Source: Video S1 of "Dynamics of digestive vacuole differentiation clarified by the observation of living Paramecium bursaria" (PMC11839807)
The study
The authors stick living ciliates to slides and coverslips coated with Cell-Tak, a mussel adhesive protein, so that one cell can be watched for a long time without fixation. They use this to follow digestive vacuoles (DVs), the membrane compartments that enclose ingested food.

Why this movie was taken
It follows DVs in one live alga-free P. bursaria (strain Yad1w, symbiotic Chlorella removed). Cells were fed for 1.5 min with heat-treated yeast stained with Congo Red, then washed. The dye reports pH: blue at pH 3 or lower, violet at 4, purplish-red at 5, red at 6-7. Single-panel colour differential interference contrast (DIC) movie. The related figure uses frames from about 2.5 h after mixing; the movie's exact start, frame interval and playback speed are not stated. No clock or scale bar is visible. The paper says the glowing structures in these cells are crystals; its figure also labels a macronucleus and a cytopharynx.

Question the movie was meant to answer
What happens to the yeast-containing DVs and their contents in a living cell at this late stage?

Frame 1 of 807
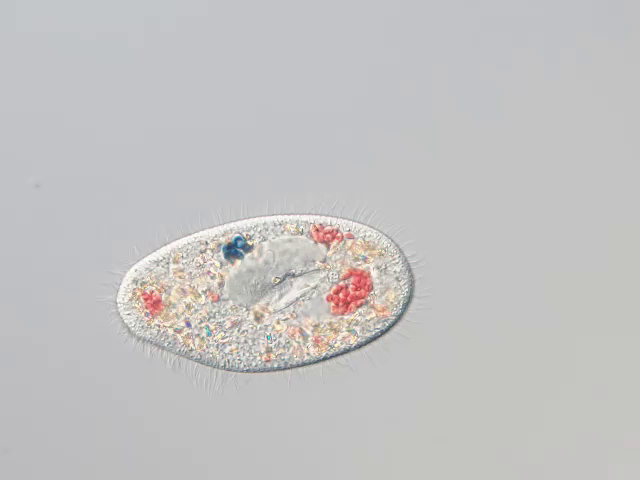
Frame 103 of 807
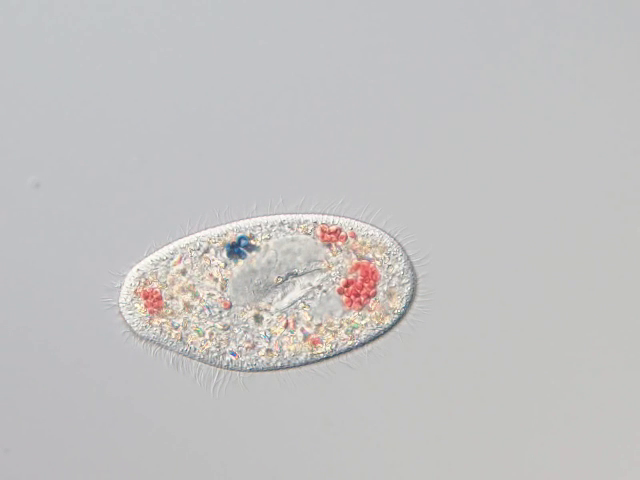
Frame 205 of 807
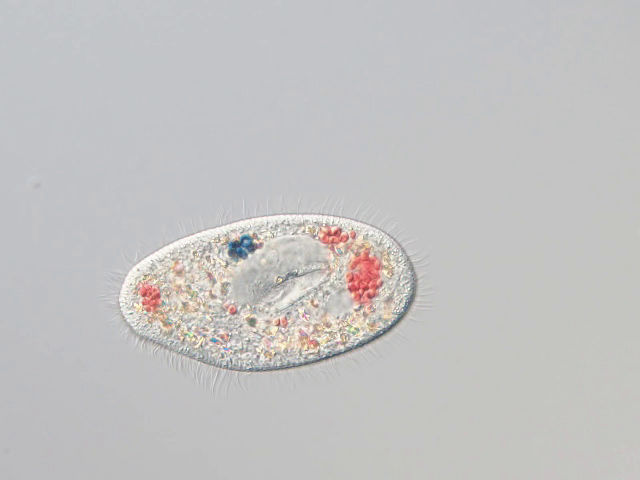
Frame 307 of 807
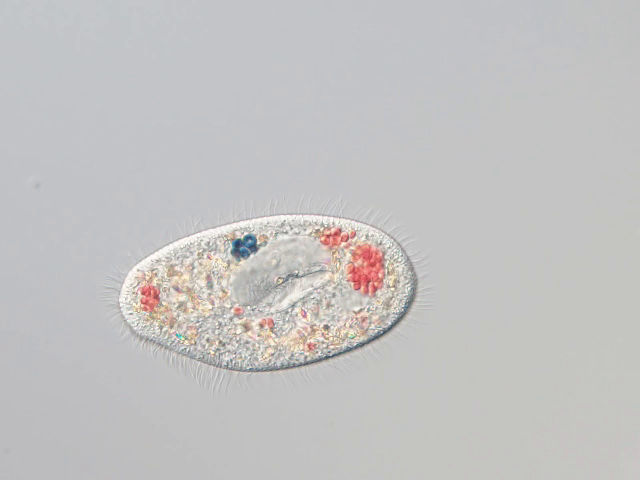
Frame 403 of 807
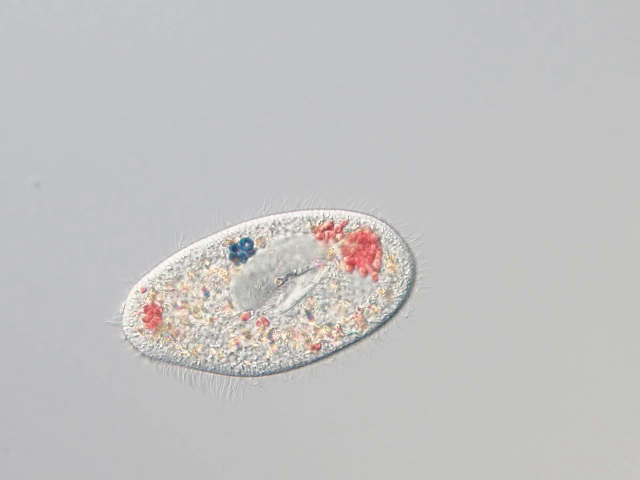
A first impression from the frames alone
One small DV stays strongly acidic among near-neutral DVs after a single short meal. The dye stays in its acid form (pH 3 or lower) in one few-yeast DV in every sampled frame, while all other sharply seen clusters report about pH 6-7. Feeding lasted only 1.5 min, so ages should be similar. Established Paramecium work expects acidification soon after uptake and later neutralisation. Late, stalled or repeated acidification is inference. The playback interval is unknown, so lack of change within the movie may only mean that the movie is short.

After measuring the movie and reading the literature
One food vacuole stays acidic among neutral ones
About two and a half hours after a short meal, one small food vacuole in one Paramecium cell still looks strongly acidic while the others look neutral, and the authors already describe such lasting acidity, with its cause unknown.

Not tested first: this movie cannot show when the acid vacuole formed, what its earlier pH was, or why it is acid. No second pH probe, acidosome marker or pump inhibitor was used.

Paramecium normally acidifies a new food vacuole within minutes and then returns it toward neutral. The first reader noticed one small vacuole still reading acid beside neutral ones. That is correct for one vacuole against three large red ones, in one cell. It is segmented in 397 of 404 frames; the misses are a focus excursion in which it is pale but blue. Its log blue/red ratio averages +0.226, against -0.247 for the large red vacuoles and -0.190 for small red spots, without overlap. The ratio is not quite steady: it falls with defocus and ends higher, toward blue rather than violet. A second detector finds one blue cluster in 98 of 101 frames here and none in 115 frames of Video S2, but that cell is only about seven minutes into digestion and cannot test a late state.

The clip seems to last about half a minute, from matching Fig. 5 panels by eye, so unchanged colour is unsurprising. The paper supplies the history. In Fig. 4, one of two initially blue vacuoles is still blue at 2 h 6 min and violet at 2 h 44 min, while the other had turned violet by 1 h 20 min and later red. About 18% of vacuoles are at pH 3 at 101-150 minutes and none afterwards, so this one, at about 150 minutes, is at the end of the reported range. The authors state that acidification persisted in certain vacuoles and that the mechanism is unclear. The vacuole itself is printed in Fig. 5.

Size is part of the account. Blue vacuoles average 6.9 micrometres and red 11.9, and here the blue one is smaller than every large red cluster in 30 of 30 sharp frames. But smaller red spots exist, probably budded yeasts, and the two blue vacuoles of Fig. 4a look alike in size yet neutralised at different times. Size may favour acidification; it does not explain its duration.

The Fig. 5 cell may be the Fig. 4 cell between panels e and f; this is inference. Delayed neutralisation is the best reading, with late formation, re-acidification and a dye artefact less likely but not excluded.

The nearest paper opened is the source itself; the next, on P. tritobursaria, scores acid vacuoles only to 80 minutes. The finding is real and already reported; little is left as new.

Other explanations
1) Later formation than the other DVs: about 7%. Free yeast was washed off after 1.5 min, but leftover yeast is not excluded, and Fig. 7 speaks of DVs 'formed between 20 and 40 min after mixing', which leaves formation time ambiguous.
2) Re-acidification of a neutralised DV: about 7%. Not excluded, as the early history is absent; neither of the 2 tracked DVs of Fig. 4 goes red to blue.
3) Dye or optical artefact (crystal, focus, dye locked in its blue form): about 6%. Against: colour on round yeasts, kept through rotation and returning after defocus; 1 of 1 DV in Fig. 4 shown going fully back from blue to red. No second probe.
4) The largest red DV never acidified: plausible and argued by the authors; this concerns the red DVs and is compatible with the main reading.

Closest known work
Nearest: PMC11839807, the source paper (opened). Same phenomenon and the same movie; persistence tracked in Fig. 4, counted in Fig. 4g and stated in the text. Left as new: only pointing out that the blue DV in Fig. 5/Video S1 is a further example, possibly the same DV as in Fig. 4, so at best no new case.
PMC13515405 (opened; P. tritobursaria): same Congo Red yeast and 1.5 min feed; acid DVs at 5-15 min, proportion of cells with them peaking at 17-40 min, scored to 80 min, blocked by NH4Cl. It does not follow one DV to 2.5 h in the passages read.
Kodama and Fujishima 2005 and Fok et al. 1982 (rapid acidification, then neutralisation) were not opened; known only as cited in the source paper.

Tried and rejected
Drift to violet: none; the ratio is higher (bluer) late, not separable from focus. Lost detections as true colour change: they are defocus. Repeated frames: none decoded. Blue cluster in Video S2: 0 of 115 frames, with Video S1 as positive control, 98 of 101. Size as full explanation: blue is smaller than every large red cluster in 30 of 30 frames, but smaller red spots exist, probably buds since one bud is seen leaving a red DV, and Fig. 4 shows that timing differs at similar size; narrowed accordingly. Identity with the Fig. 4 cell: by eye only. Literature searches gave nothing closer.

